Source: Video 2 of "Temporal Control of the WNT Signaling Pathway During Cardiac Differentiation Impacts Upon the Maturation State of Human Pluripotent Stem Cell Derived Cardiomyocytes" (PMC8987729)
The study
The authors turn human pluripotent stem cells (one embryonic line, H7, and two induced lines, MD1-C16 and 79C1) into cardiomyocytes in a chemically defined medium. They first activate WNT signalling with CHIR-99021, then block it with two WNT inhibitors, and compare schedules that differ in the length of CHIR treatment and in whether there is a rest period before the inhibitors.

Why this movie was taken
It is part of the basic description of the living cultures. The text cites Videos S1 and S2 together for the "1 + 2 + 2" and "2 + 2" schedules; by order this is probably "2 + 2" (CHIR 2 days, then inhibitors 2 days), but the file has no label. Cell line, inhibitor pair and day are not stated. Single greyscale transmitted-light panel, no fluorescent marker apparent. The printed clock runs from 0 to 5.885 s; some file frames are repeats. The white bar at lower left is a scale bar of unstated length.

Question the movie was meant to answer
What does the culture look like, and do the cells move over these seconds; if so, where and with what timing?

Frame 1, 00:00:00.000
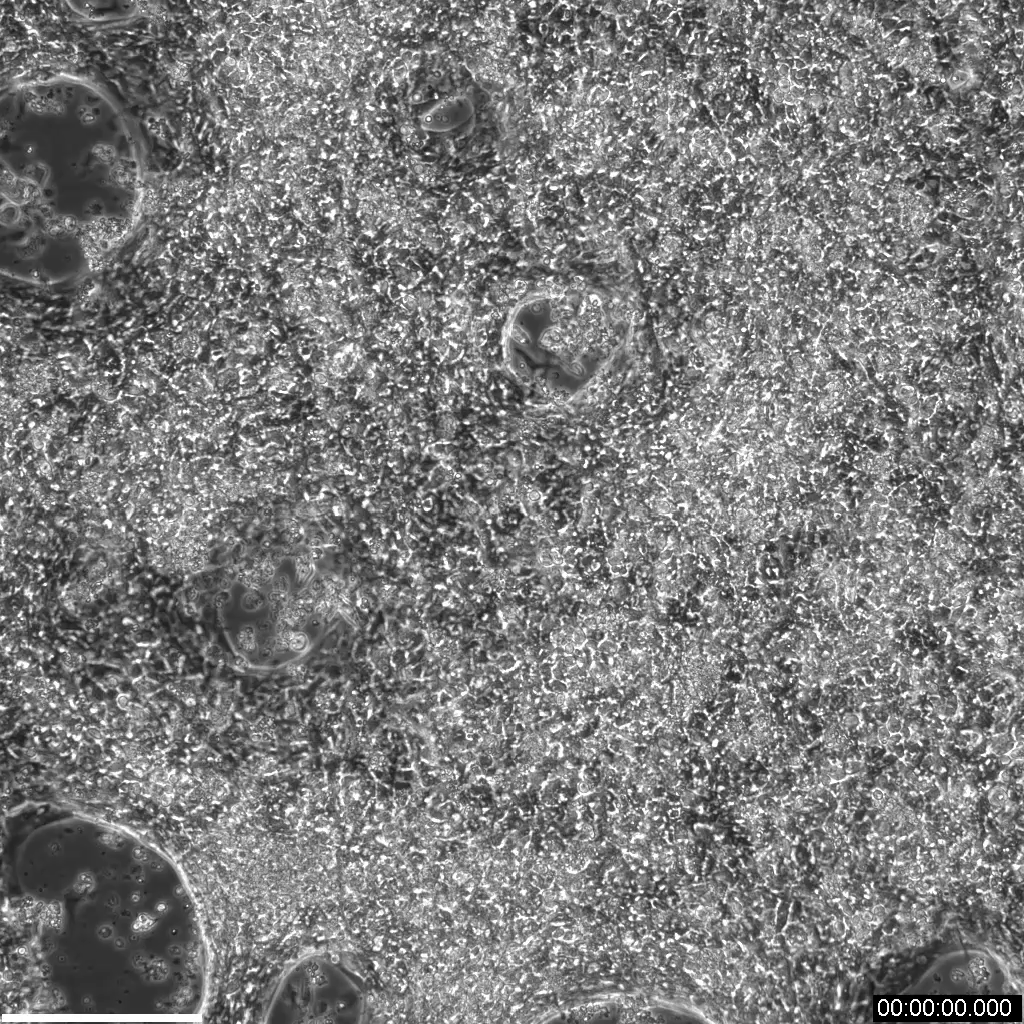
This culture is a crowded sheet of differentiating human pluripotent stem cells, probably several cells deep in places, since borders sharpen and blur across it. The early CHIR-99021 pulse inhibits GSK3, so β-catenin builds up and pushes cells toward mesoderm; the later WNT block steers that mesoderm toward a cardiac fate. In cardiomyocytes generally, an action potential admits calcium, the sarcoplasmic reticulum releases more, and sarcomeres shorten; gap junctions pass excitation on, so a connected sheet can twitch together. Six seconds is too short for appreciable crawling or division but long enough for a few beats, so the movie tests whether cells contract, and whether they do so together.

At time zero the cells are packed nearly edge to edge, with refractile borders and granules hiding most individual outlines. The sheet is interrupted by rounded gaps with smooth, bright rims, around some of which elongated cells or fibres curve. Such rims suggest a sheet under tension that has pulled back or opened where adhesion failed, though local cell death could also have made the gaps; a few rounded cells and clumps remain inside. Striations cannot be resolved and no marker identifies cardiomyocytes, so this still shows neither their identity nor whether they are contracted or relaxed.

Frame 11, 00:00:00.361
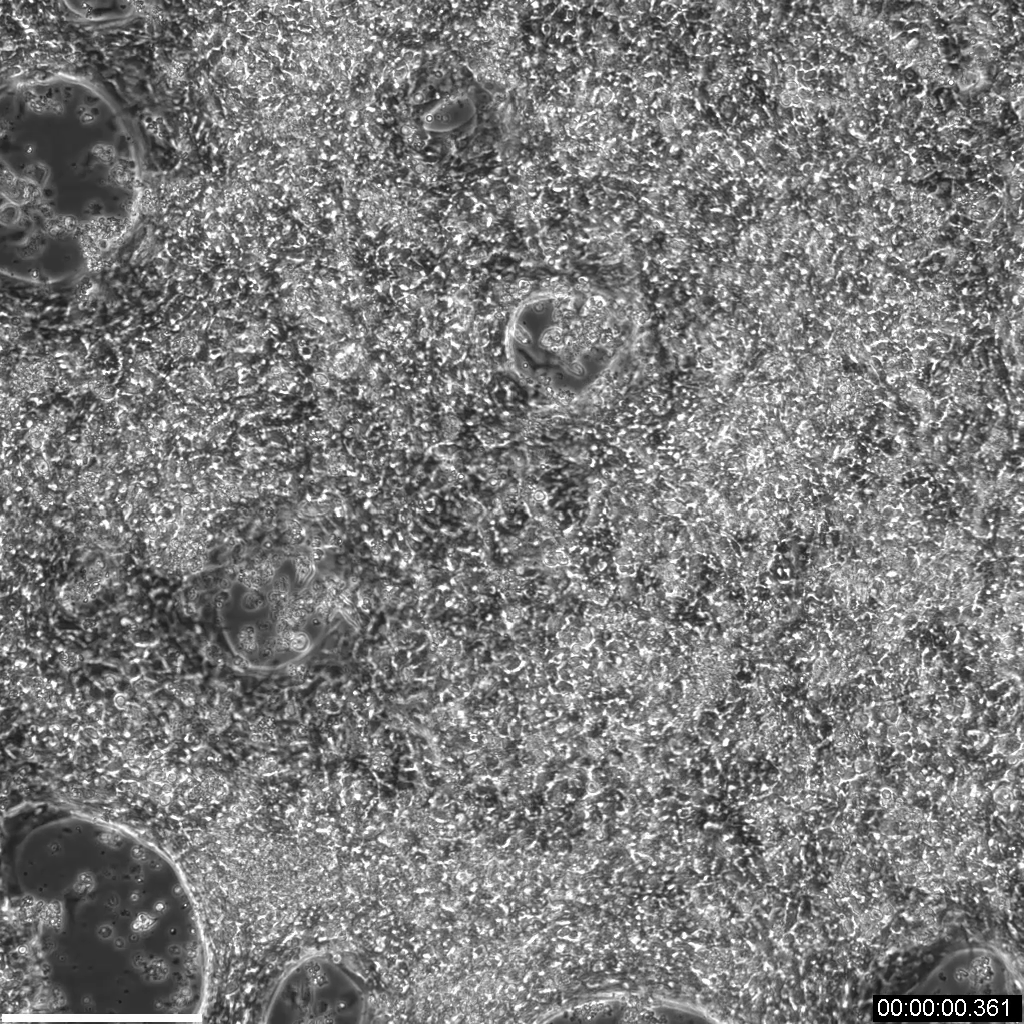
The sheet is being pulled toward its far side, the side away from the two large gaps, within a fraction of a second, far too fast for crawling or growth and best explained by cardiomyocytes shortening. Far-side cells start to move by about 0.08 s, reach full displacement near 0.32 s and at the very edge are already turning back by 0.36 s. Cells nearer the centre start later: those at the central gap set off at about 0.2 s and are in mid-stroke. Cells beside the two large gaps are instead still easing slightly the other way, probably finishing a beat that began before the movie; debris in those gaps stays put, so this is not stage drift.

Until about 0.3 s the moving tissue is stretched, by 2 to 3% where it is strongest, not shortened. The first contractile cells therefore probably lie beyond the far edge of the field, and the cells seen moving here are at first pulled along through junctions and matrix. Only by 0.32 to 0.36 s does the far edge itself begin to shorten. A calcium-triggered twitch would fit this timing, but calcium is not imaged, and one stroke cannot establish rhythm.

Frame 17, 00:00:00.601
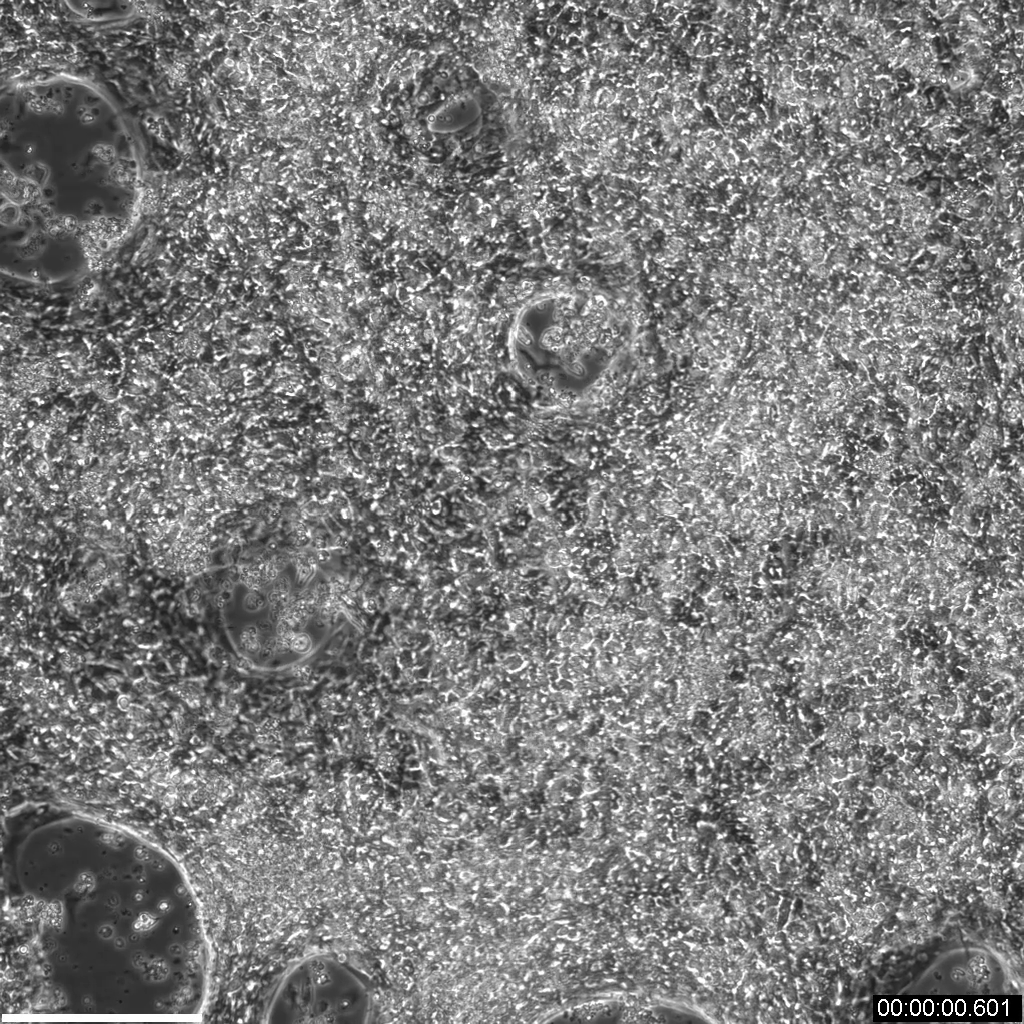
The contraction is now travelling inward across the sheet as a wave, from the far side toward the two large gaps. Shortening begins at the far edge at about 0.32 s, reaches the far rim of the central gap near 0.44 s and its near rim near 0.52 s. Each region is first drawn outward, toward the tissue already shortening, and then turns back as the wave passes through it. Far-side cells are almost home by 0.60 s; cells at the central gap turn at about 0.52 s, after moving nearly as far as the far-side cells did; by 0.60 s mainly the cells beside the large gaps are still moving outward, and those move only about a third as far.

The two sides therefore approach each other only because they are at different stages of the same stroke. Both rims of the central gap are carried outward together, while cells on its floor and debris in the large lower gap barely move, so the sheet slides over material fixed to the dish. The far half shortens by roughly 2 to 3% below its resting length, which recoil from stretch would hardly do. A wave of excitation in coupled cardiomyocytes fits best, though voltage and calcium are not imaged.

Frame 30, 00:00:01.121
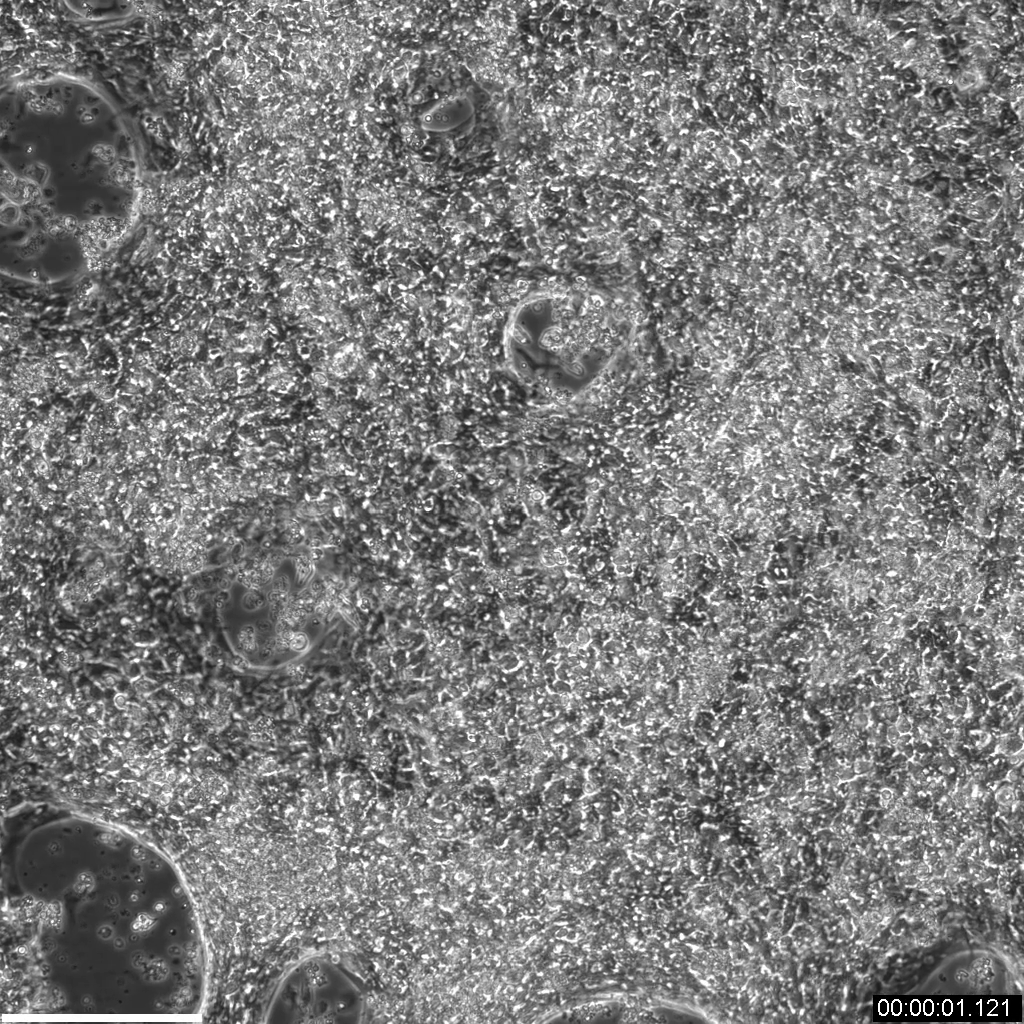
The first wave dies out beside the large gaps as the far side starts a second, which makes repeated beating the best explanation. Relaxation follows the order of contraction: far-side cells are at rest from about 0.64 to 0.84 s, cells at the central gap return by about 0.76 s, and cells beside the large gaps turn only near 0.7 s and keep easing back until roughly 1.05 s. The sheet as a whole is thus never quite still; while one side finishes relaxing, the other has begun again. Locally, each region's pause fits calcium pumped back into stores and sarcomeres lengthened.

Far-side cells begin moving outward again at about 0.88 s and are at full displacement by 1.12 s, when cells at the central gap have covered about a third of their stroke. The start comes some 0.84 s after the first, close to 70 per minute if regular, though two cycles cannot prove regularity.

Because the second stroke starts from rest and again stretches the far half first, it is a contraction pulling from the far edge or beyond, not a relaxation.

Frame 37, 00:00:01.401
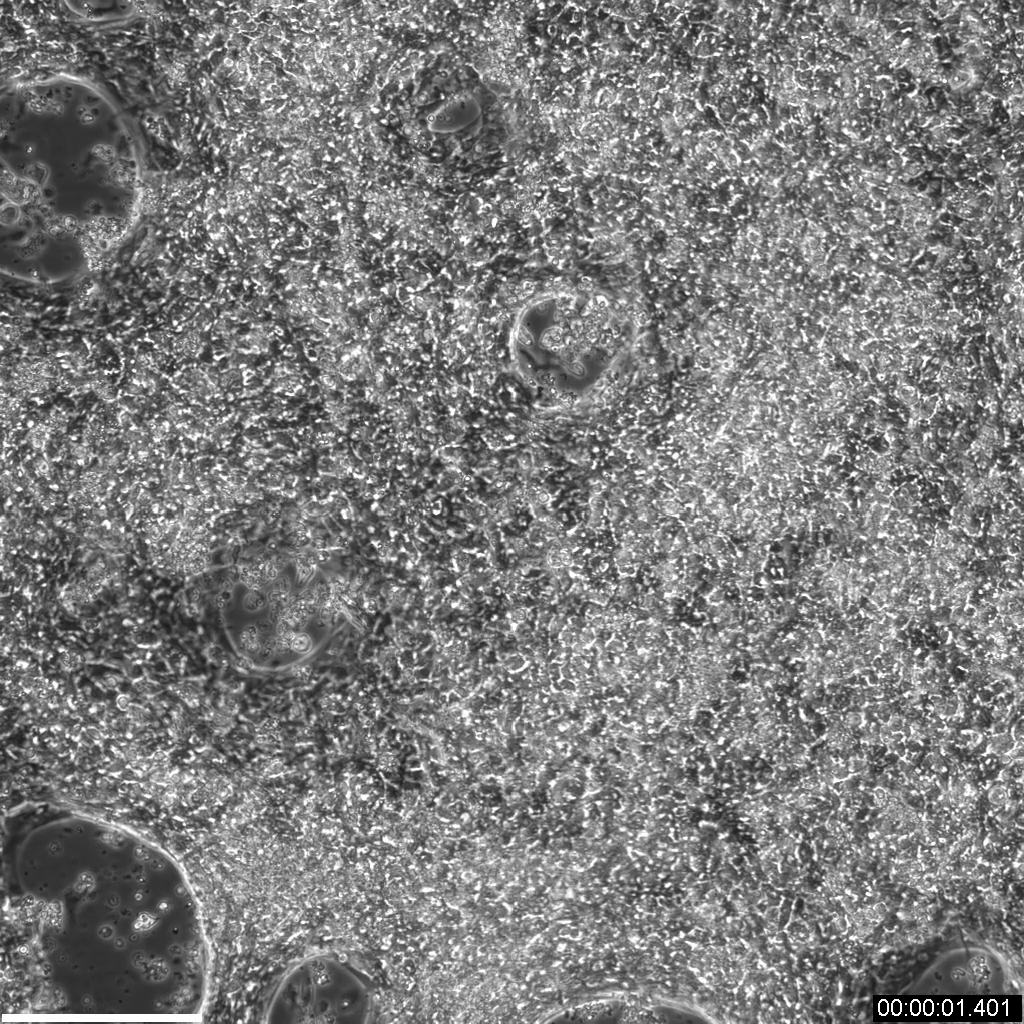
The second wave crosses the sheet in the same order as the first, so this is a reproducible sequence rather than a chance twitch. Far-side cells reach full displacement near 1.16 s and are almost home by 1.40 s. Cells at the central gap keep moving outward until about 1.36 s and then turn; cells between that gap and the large gaps are turning at 1.40 s, and cells beside the large gaps are still being drawn outward. The front of shortening sweeps through the central gap between about 1.24 and 1.36 s. Debris in the large lower gap stays put.

The delay from far side to centre is about 0.2 s, as in the first beat, and the smooth gradient of timing between them argues against just two groups of cells taking turns. One wave of excitation passing from cell to cell fits this best. A graded difference in contraction speed across the sheet could also produce it, but would have to be arranged in the same order as the wave. As before, tissue ahead of the front is stretched and tissue behind it is shortened, so cells within the field are probably contracting themselves.

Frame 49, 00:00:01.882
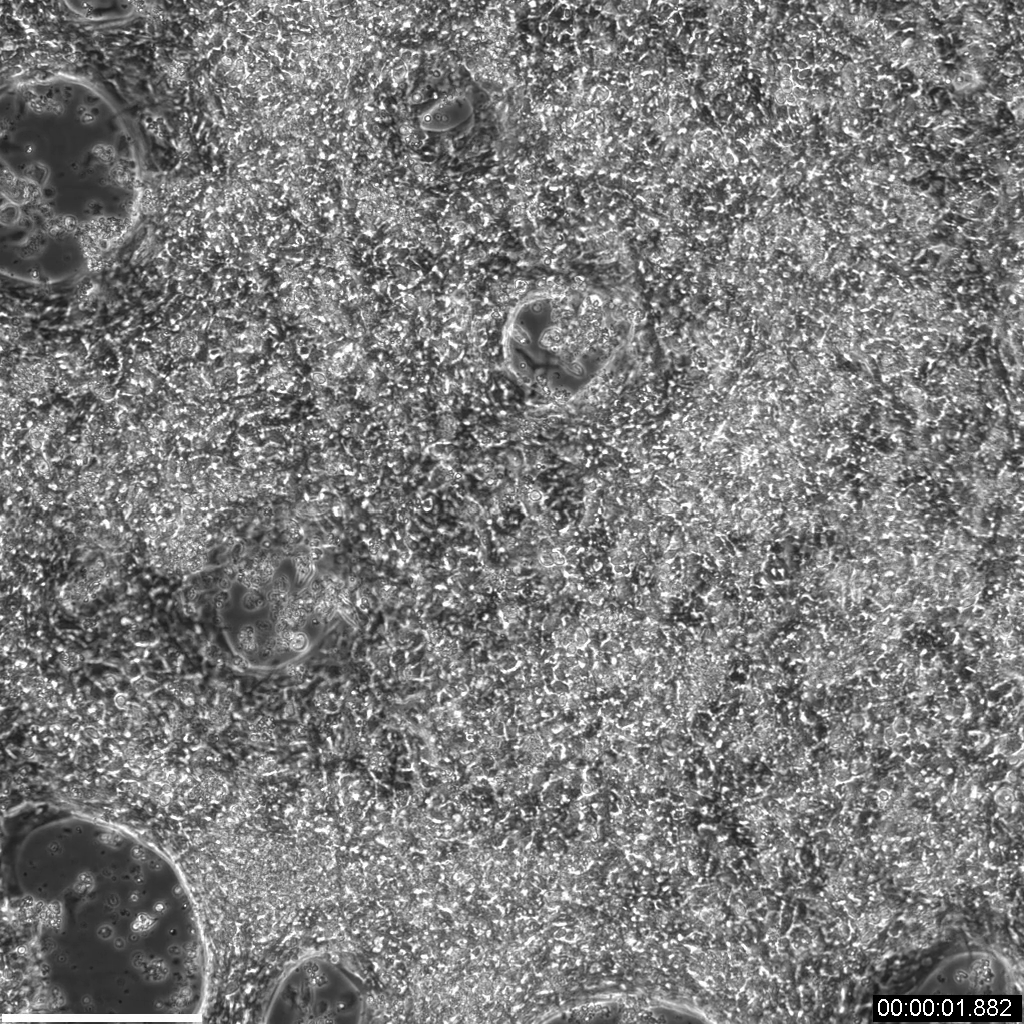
The second wave fades out beside the large gaps, and the third is already well under way on the far side. From 1.40 to about 1.60 s cells around the central gap slide back toward the large gaps, quickly and then more slowly; cells beside the large gaps turn only at about 1.52 s and are back by 1.88 s. Both rims of the central gap slip past cells on its floor that hardly move, so the sheet is lengthening over the substrate.

Fast return followed by a slow tail fits calcium leaving the cytosol, cross-bridges detaching, and stretched neighbours and matrix recoiling. In other sheets of stem-cell cardiomyocytes the fast phase was attributed to reuptake into stores and the slow one to sodium-calcium exchange (PMC7511828); neither is measured here.

Far-side cells rest only from about 1.48 to 1.68 s. They set off again at about 1.72 s and by 1.88 s have covered most of their stroke, as cells at the central gap begin to follow. This start comes about 0.84 s after the second, the same spacing as before, so the pacing looks regular over three beats.

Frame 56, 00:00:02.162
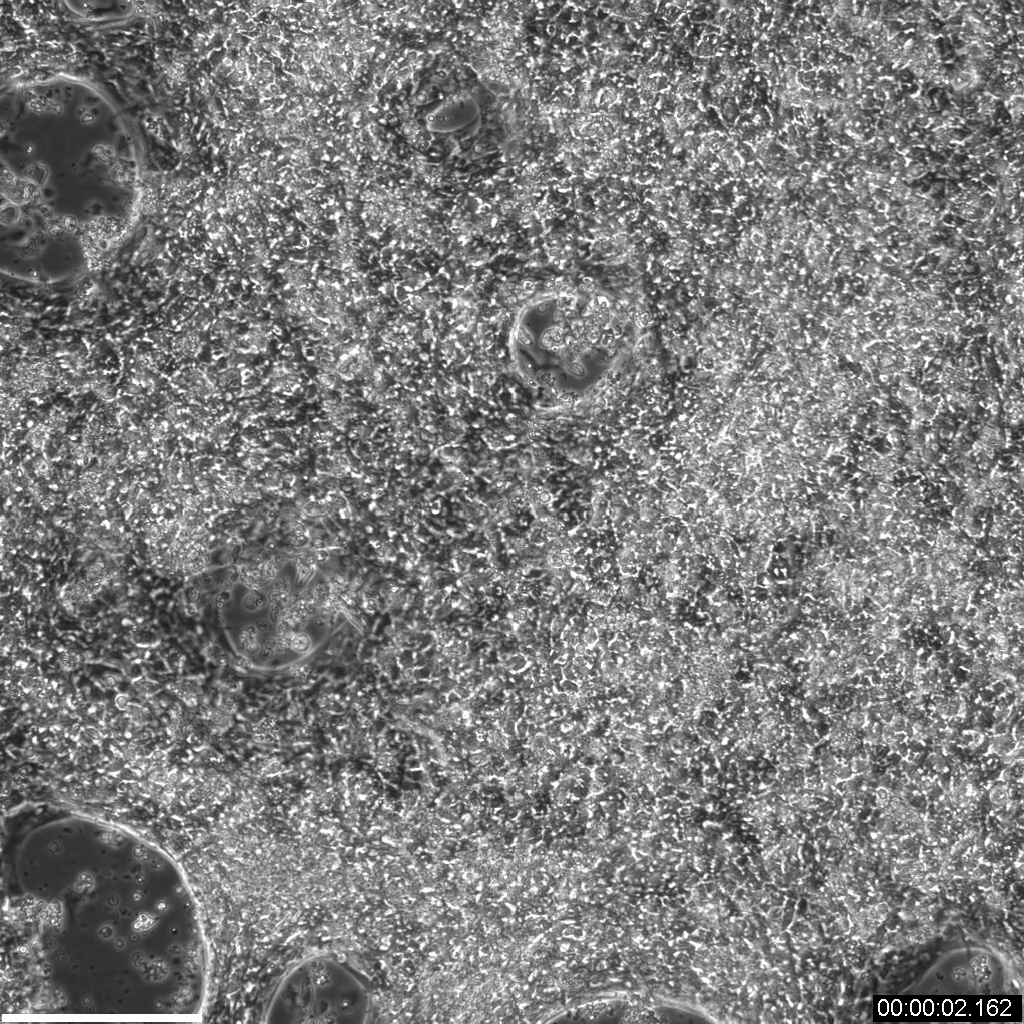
The third wave crosses in the same order and at the same pace, so one pacemaker feeding the whole sheet is likelier than independent regions. Far-side cells reach full displacement near 1.96 s; the turning point then moves inward and arrives at the central gap at about 2.16 s, while cells beside the large gaps are still being drawn outward. The far-to-centre delay is again about 0.2 s, whereas separate pacemakers would tend to drift apart. Strokes so far come every 0.80 to 0.84 s, about 73 per minute. Debris in the large gaps stays put.

At this pace the wave takes about 0.4 s to cross the whole field. In other stem-cell cardiomyocyte sheets electrical waves travelled at 35 to 120 mm per second (PMC5339708), and a case described as slow still reached 14 mm per second (PMC13628578). The field would have to be about 6 mm wide to match even that one, and it is probably nearer 1 mm, judging by the small, crowded cells. The wave is therefore probably slow, as weak gap-junction coupling, immature sodium current or a winding path among non-muscle cells would make it; mechanical delay in a soft, attached sheet may add to the lag.

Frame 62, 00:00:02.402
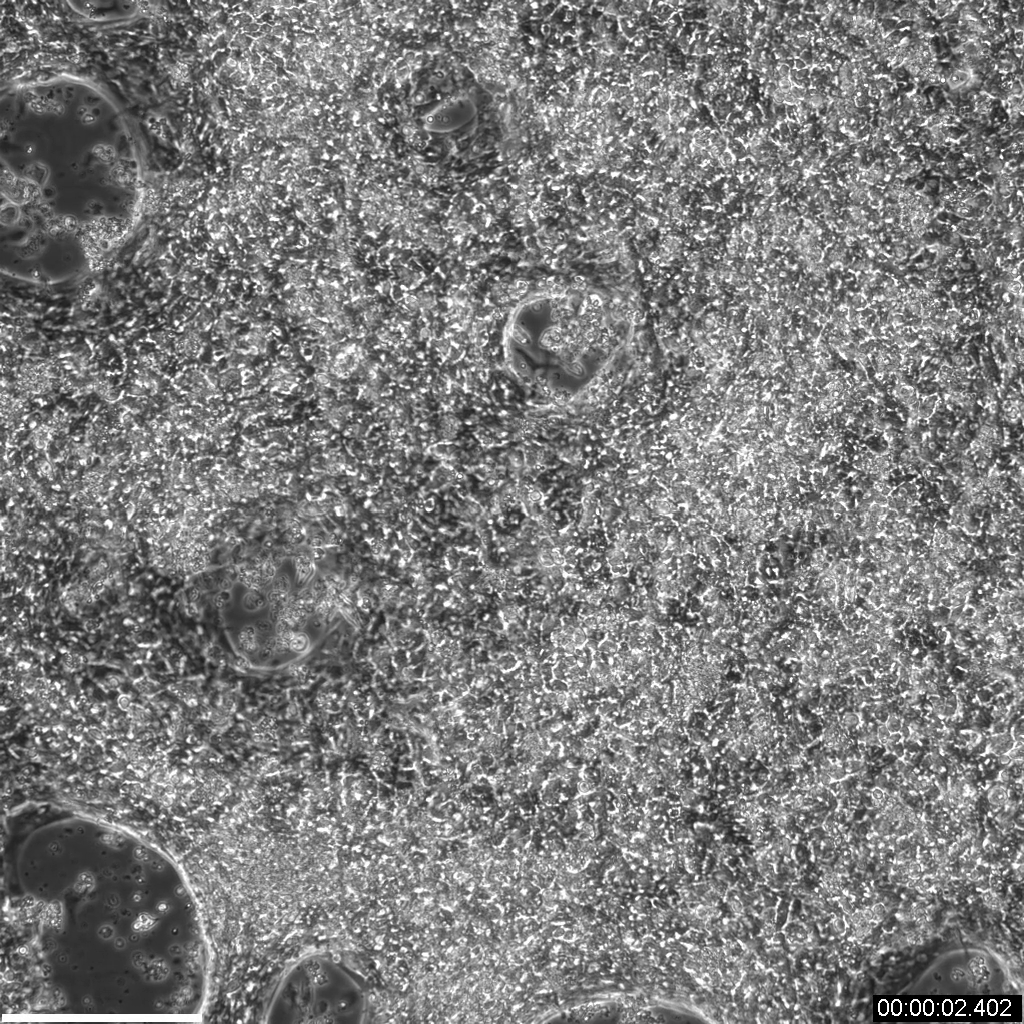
The third wave leaves the centre and spends itself beside the large gaps. Cells at the central gap slide back toward the large gaps, mostly by about 2.36 s, and both its rims return together while cells on its floor hardly move. The far side, relaxed first, is at rest. Cells beside the large gaps are the last to be drawn outward: they reach their small maximum only at about 2.36 s and are still displaced at 2.40 s, so the sheet as a whole is not yet relaxed.

The fast-then-slow return at the centre repeats the second beat's. It fits falling cytosolic calcium letting cross-bridges detach, while elastic neighbours and matrix pull the tissue home against viscous drag.

Beside the large gaps the tissue is stretched by 2 to 3% as the wave approaches but hardly shortens after it arrives. Those cells are therefore probably mostly passive, through few cardiomyocytes, strong attachment near the rims, or both. Successive beats do not fuse, because each region has time to return before it is pulled again.

